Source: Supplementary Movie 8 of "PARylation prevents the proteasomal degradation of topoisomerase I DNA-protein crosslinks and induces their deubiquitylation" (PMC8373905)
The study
The authors track single TOP1 molecules in live human osteosarcoma U2OS cells, and use biochemistry, to ask how poly(ADP-ribosyl)ation and its removal by the enzyme PARG bear on the repair of TOP1 trapped on DNA.

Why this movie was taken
It is one of a set comparing cells before treatment and after DMSO, the proteasome inhibitor bortezomib, a PARG inhibitor (PARGi, PDD00017273), camptothecin (CPT, a drug that traps TOP1 on DNA), CPT + bortezomib, and CPT + PARGi. This file is CPT + PARGi (CPT 100 µM, 2 h; PARGi 10 µM, given as a pre-treatment). Cells were transfected with human TOP1 fused to HaloTag and labelled with Janelia Fluor 549 ligand; the fluorescent spots, shown in orange on black, report TOP1-HaloTag molecules. Single panel, live imaging with a 100× objective and inclined illumination; 500 frames, 162 × 162 pixels. Frame interval and scale are not stated, and no clock or scale bar is visible.

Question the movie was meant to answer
How mobile are TOP1 molecules, and how many are detected, after combined CPT and PARGi treatment?

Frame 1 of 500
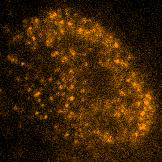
TOP1 relaxes the supercoils that transcription and replication build up, by nicking one DNA strand, bonding covalently to it through a tyrosine, letting the helix turn, and resealing. Normally that bond is brief, so the enzyme alternates between diffusing, binding and cutting. Camptothecin wedges into the cut and blocks resealing, leaving TOP1 crosslinked to DNA. Cells clear such crosslinks partly by ubiquitin-driven proteasomal digestion, after which TDP1 can remove the remaining peptide. PARP1 also adds poly(ADP-ribose) chains at these lesions, and PARG trims them; with PARG inhibited the chains should persist. The experiment asks whether trapped TOP1 then stays on DNA, as many slow or immobile molecules.

At the start of the recording, TOP1-HaloTag fills what is probably one U2OS nucleus, as discrete spots over a diffuse haze. It is densest in a band along one curved margin and sparser, more separately spotted, on the opposite side. The spots could be trapped single molecules or several unresolved ones; the haze could be fast-moving or out-of-focus TOP1. Darker interior patches may be nucleoli, which TOP1 is known to leave under camptothecin, but no nucleolar marker confirms this. Trapping cannot be judged yet: one frame gives position, and only persistence in place will show immobility.

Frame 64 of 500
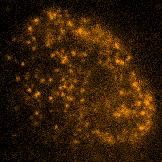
Many TOP1 molecules are staying put on what is probably chromatin, as expected if camptothecin holds them in cleavage complexes. Of roughly 100 sites occupied at the start, about 70 are still occupied by frame 64. An isolated spot near the sparse edge keeps its position throughout, as do a bright pair further inside and several sites along the dense margin. Freely diffusing TOP1 would leave such small areas, so stable binding is the simplest reading. Position alone cannot separate a covalent crosslink from tight non-covalent binding, or show what PARG inhibition adds.

Some signal is lost, often abruptly. Beside the isolated spot, one part of a small cluster drops out at about frame 62 within a few frames, while its neighbour stays in place; several interior spots go the same way. A drop this sudden fits one dye bleaching or one molecule leaving DNA, so it is not evidence of repair.

TOP1 also arrives: a spot holds one place near the sparse edge for only about ten frames from frame 39, and another appears deeper in the sparse half at about frame 55 and stays. With the persistent haze, this suggests that a mobile pool coexists with the bound one.

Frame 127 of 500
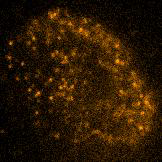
Many TOP1 molecules remain bound in place, which strengthens the case for a long-lived immobile population under camptothecin. Several separate spots in the sparse part of the nucleus, including the isolated one noted earlier, and others along the dense margin hold position throughout. Since immobile spots vanish without drifting away, their disappearance tells us little about mobility; one bright, separate spot low in the nucleus goes abruptly at about frame 91.

Signal also appears at new sites, each within a frame or two. One spot arrives inside the dense end at frame 102, slightly offset from a spot that had faded there early in the recording, and another at the sparse edge at frame 106; both stay. A third, close to the second, flashes for only about three frames near frame 127. Bleaching cannot produce gains, so diffusing TOP1 may be binding DNA there, sometimes stably and sometimes only briefly; dye recovery from a dark state could look the same. Meanwhile haze inside the dense margin falls by about a fifth, little more than the fall across the whole field, as gradual bleaching would do. Net TOP1 loss, and any effect of PARG inhibition, cannot be read from this.

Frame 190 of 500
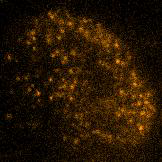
TOP1 still occupies many fixed sites, so the bound population outlasts this interval too. About 60 of the 78 sites occupied at frame 127 are still occupied at frame 190, including one spot at the sparse edge, several further inside and others along the dense margin, as cleavage complexes held by camptothecin should be. Some vary in brightness without moving, probably through dye flicker, focus or overlapping molecules.

The sparse side loses several spots one at a time, without visible movement first. The molecule that arrived at frame 106 vanishes at about frame 153, after some 47 frames in place. The isolated spot followed since frame 1, and another long-held spot lower in the sparse half, both go within a few frames of each other at about frame 169. Each drops to background in a few frames, which fits single dyes bleaching or single molecules leaving DNA. The losses look concentrated here perhaps only because single spots stand out against less haze. A few spots appear in just one sampled frame, including one well outside the dense nuclear signal; these could be mobile molecules or stray dye, and do not show new binding.

Persistence supports trapping, but the contribution of PARG inhibition still needs comparison with camptothecin alone.

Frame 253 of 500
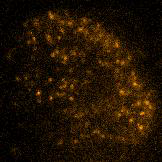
TOP1 now shows both long stays and brief visits. With the outer isolated spot gone, the clearest landmark is a brighter molecule or small cluster further inside the sparse half, held since frame 1. It, two neighbours just inside it and several sites along the dense margin stay put throughout. This further supports a bound population, probably cleavage complexes held by camptothecin. A dimmer companion touching the bright site has faded by about frame 195, leaving the main spot at full brightness, so this site held more than one dye.

Beside one of the inner neighbours, a second spot appears at frame 194, blinks off for a frame or two, and is gone at 221. At the upper sparse edge, a bright spot holds one place from frame 239 to about 252. Binding by diffusing TOP1 for about 27 and 14 frames could produce both, so not every bright spot need be a lasting crosslink; dye recovery and bleaching could look the same.

An interior spot held until about frame 252 drops out at 253–254, and haze deeper in the nucleus weakens, without clear movement elsewhere. Gradual bleaching is the simplest explanation, so fewer detected molecules would not by itself mean repair.

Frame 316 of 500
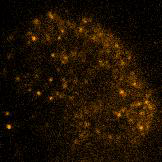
TOP1 continues to hold fixed sites while some neighbouring molecules drop out, so the bound population is thinning rather than moving. The bright site in the sparse half, two of its neighbours and several dense-margin sites keep their positions throughout, still consistent with camptothecin-held cleavage complexes. Another interior neighbour drops at about frame 307 without drifting, and other interior groups shrink to one or two spots. Bleaching or release could both do this.

Near the upper sparse edge, a site occupied since frame 1 grows brighter by half at about frame 280 while a close neighbour fades. A site inside the dense margin, also occupied from the start, brightens by about a third at about frame 285. A second TOP1 molecule may have bound at or beside each, but dye recovery or refocusing would look the same. A separate interior spot stays only from about frame 300 to 314, probably a brief binding.

Two bright spots appear beyond the dense nuclear signal. One holds its place from about frame 313, and the other is present from 315 to the last frame. These few frames of immobility could be brief binding by TOP1-HaloTag or dye stuck outside the nucleus, and should not yet count as trapping.

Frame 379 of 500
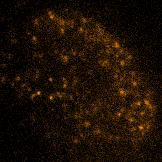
TOP1 remains bound at most of its long-held sites, while molecules at the nuclear border and beyond behave differently. The bright site in the sparse half, neighbours just inside it and several dense-margin sites keep their positions throughout, consistent with cleavage complexes held by camptothecin. The molecule or cluster near the upper sparse edge dims and recovers more than once without moving, near frames 342 and 362, so a dim frame there does not mean release; dye flicker or focus could cause it.

Two interior sites are lost in turn without drifting: one at about frame 365, the other at about 372. Bleaching or departure from DNA could explain either.

The two spots outside the dense signal lasted only to frames 317 and 320, which weakens any reading of them as trapped TOP1. Another there flashes in a single frame, 347, and one nearer the upper edge flickers from about frame 329 to 341; these are probably mobile TOP1-HaloTag or free dye. At the lower nuclear border, by contrast, a spot appears abruptly at frame 337, holds one place for 14 frames and is gone at 351, as a short binding event would. A spot beside the bright sparse-side site becomes clear only at about frame 378, too late to call binding.

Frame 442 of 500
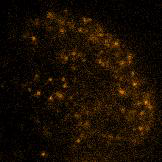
TOP1 keeps thinning out at individual sites without any general release: 36 of the 40 sites detected at frame 442 were already occupied at 379, so the bound population still looks long-lived. The bright site in the sparse half, several neighbours just inside it, the molecule or cluster at the upper sparse edge and several dense-margin sites hold position throughout, consistent with camptothecin-trapped complexes.

Losses come one site at a time. Inside the broad end of the dense margin, one spot held since frame 1 vanishes at about frame 387, and the one that arrived at frame 102 goes at about 393, after some 290 frames in place. Long-held spots are also lost at the sparse edge at about frame 387 and at the lower margin between 402 and 406. Bleaching or release could explain each.

TOP1 probably also binds more briefly: a spot at the upper margin arrives at frame 389, holds one place for 32 frames and is gone at 421. The spot beside the bright sparse-side site had faded by 385, so it was no lasting crosslink. Beyond the dense signal, a spot faintly present from about frame 417 keeps its place and brightens by 442; immobility over some 25 frames is likely, but its identity and location remain uncertain.

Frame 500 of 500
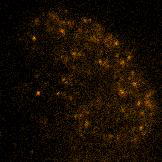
TOP1 ends the recording with its most durable sites still occupied, while neighbouring molecules drop out in place. The bright site in the sparse half, the one at the upper sparse edge and several dense-margin sites persist to the last frame, as expected for camptothecin-held complexes. The bright site's neighbours, all held since frame 1, go abruptly: one at about frame 466, one at 491 and one at 498. A long-lived bright margin site falls to about two thirds of its brightness from frame 493, and a spot beside it, also held from the start, dims around frame 463 and recovers, so its return is not new binding. Bleaching or release fits the losses.

The spot beyond the dense signal is lost at about frame 457, after some 40 frames in one place, so it was probably attached to something for that time.

Overall, this cell supports a large immobile TOP1 population alongside a probably mobile one: 24 of 95 sites occupied at the start are occupied at the end. In the study's companion movies, one cell each, 64 of 95 sites persist over 60 frames here, against 20 of 36 with camptothecin alone, 17 of 79 with DMSO and 10 of 39 with PARGi alone. Camptothecin therefore probably accounts for most of the immobility. PARG's own contribution, absolute residence times and repair remain unresolved.

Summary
TOP1 relaxes DNA supercoils by cutting one strand, bonding briefly to it and resealing. Camptothecin blocks resealing and traps the enzyme. Repair removes it partly through the proteasome and TDP1, and PARG inhibition should preserve poly(ADP-ribose) at these lesions.

In this cell, already treated at frame 1, TOP1-HaloTag occupies discrete sites over a haze in what is probably one nucleus. Many sites stay fixed, as expected of camptothecin-held complexes. A bright molecule or cluster inside the sparse half and several dense-margin sites persist from frame 1 to 500, while an isolated spot nearer the sparse edge lasts only to frame 169. Others arrive and stay, such as one inside the dense end from frame 102 to about 392, or visit briefly, such as spots at frames 194–220, 239–252 and 389–420. Spots vanish in place within a few frames, as single dyes or molecules would, while the haze weakens. Bleaching, release or focus change could explain this decline, so it does not measure repair.

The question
The movie answers this partly. Most detected TOP1 molecules or clusters are immobile: 64 of 95 sites occupied at the start are occupied 60 frames later, and 24 of 95 at the end. The same measure over 60 frames gives 20 of 36 in the camptothecin-alone movie, 17 of 79 with DMSO, 10 of 39 with PARGi alone and 4 of 41 before treatment. The immobility therefore goes with camptothecin rather than PARGi alone. Over 250 frames, camptothecin alone (15 of 36) and the combination (43 of 95) are close, so one cell each cannot show a longer stay with PARGi.

Detected spots fall from about 86 per frame in the first 50 frames to about 33 in the last 50. Camptothecin alone falls from about 33 to 14. The combination cell has more spots throughout, but labelling, expression and field size may differ, spots overlap, and dyes probably bleach. The haze and short visits suggest a mobile fraction, but fast molecules were not tracked. Without a frame interval or scale, diffusion rates and residence times are unknown.

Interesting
1. TOP1 signal stays low in an interior patch beside the dense margin, at about 40% of the margin's signal from start to end, and no brief visit was detected there. In the DMSO movie, bright rounded patches stand out instead. The patch could be a nucleolus depleted of TOP1, as expected under camptothecin. Confidence in the depletion is moderate, and in nucleolar identity low. A live nucleolar marker, imaged before and after treatment, would test it.

2. One site at the upper sparse edge is occupied from frame 1 to 500 but brightens and dims in place, rising near frames 280 and 402 and dipping near 342 and 362. Several TOP1 molecules might share or reuse one DNA region, perhaps a transcribed or supercoiled one, but dye flicker or focus is at least as likely. Confidence is low. Two-colour sparse labelling, fixed-cell dye controls and a catalytically inactive TOP1 would help.

3. TOP1 is denser along one curved margin throughout, and almost no brief spot appears beyond it, whereas brief spots are common on and beyond the sparse side. The curved margin is probably a true nuclear border, while on the other side the nucleus may tilt out of the illuminated layer, or TOP1-HaloTag or free dye may lie in the cytoplasm. The asymmetry is clear; its cause is not. Optical sections with DNA and lamina labels, and rotating the illumination direction, would separate these.

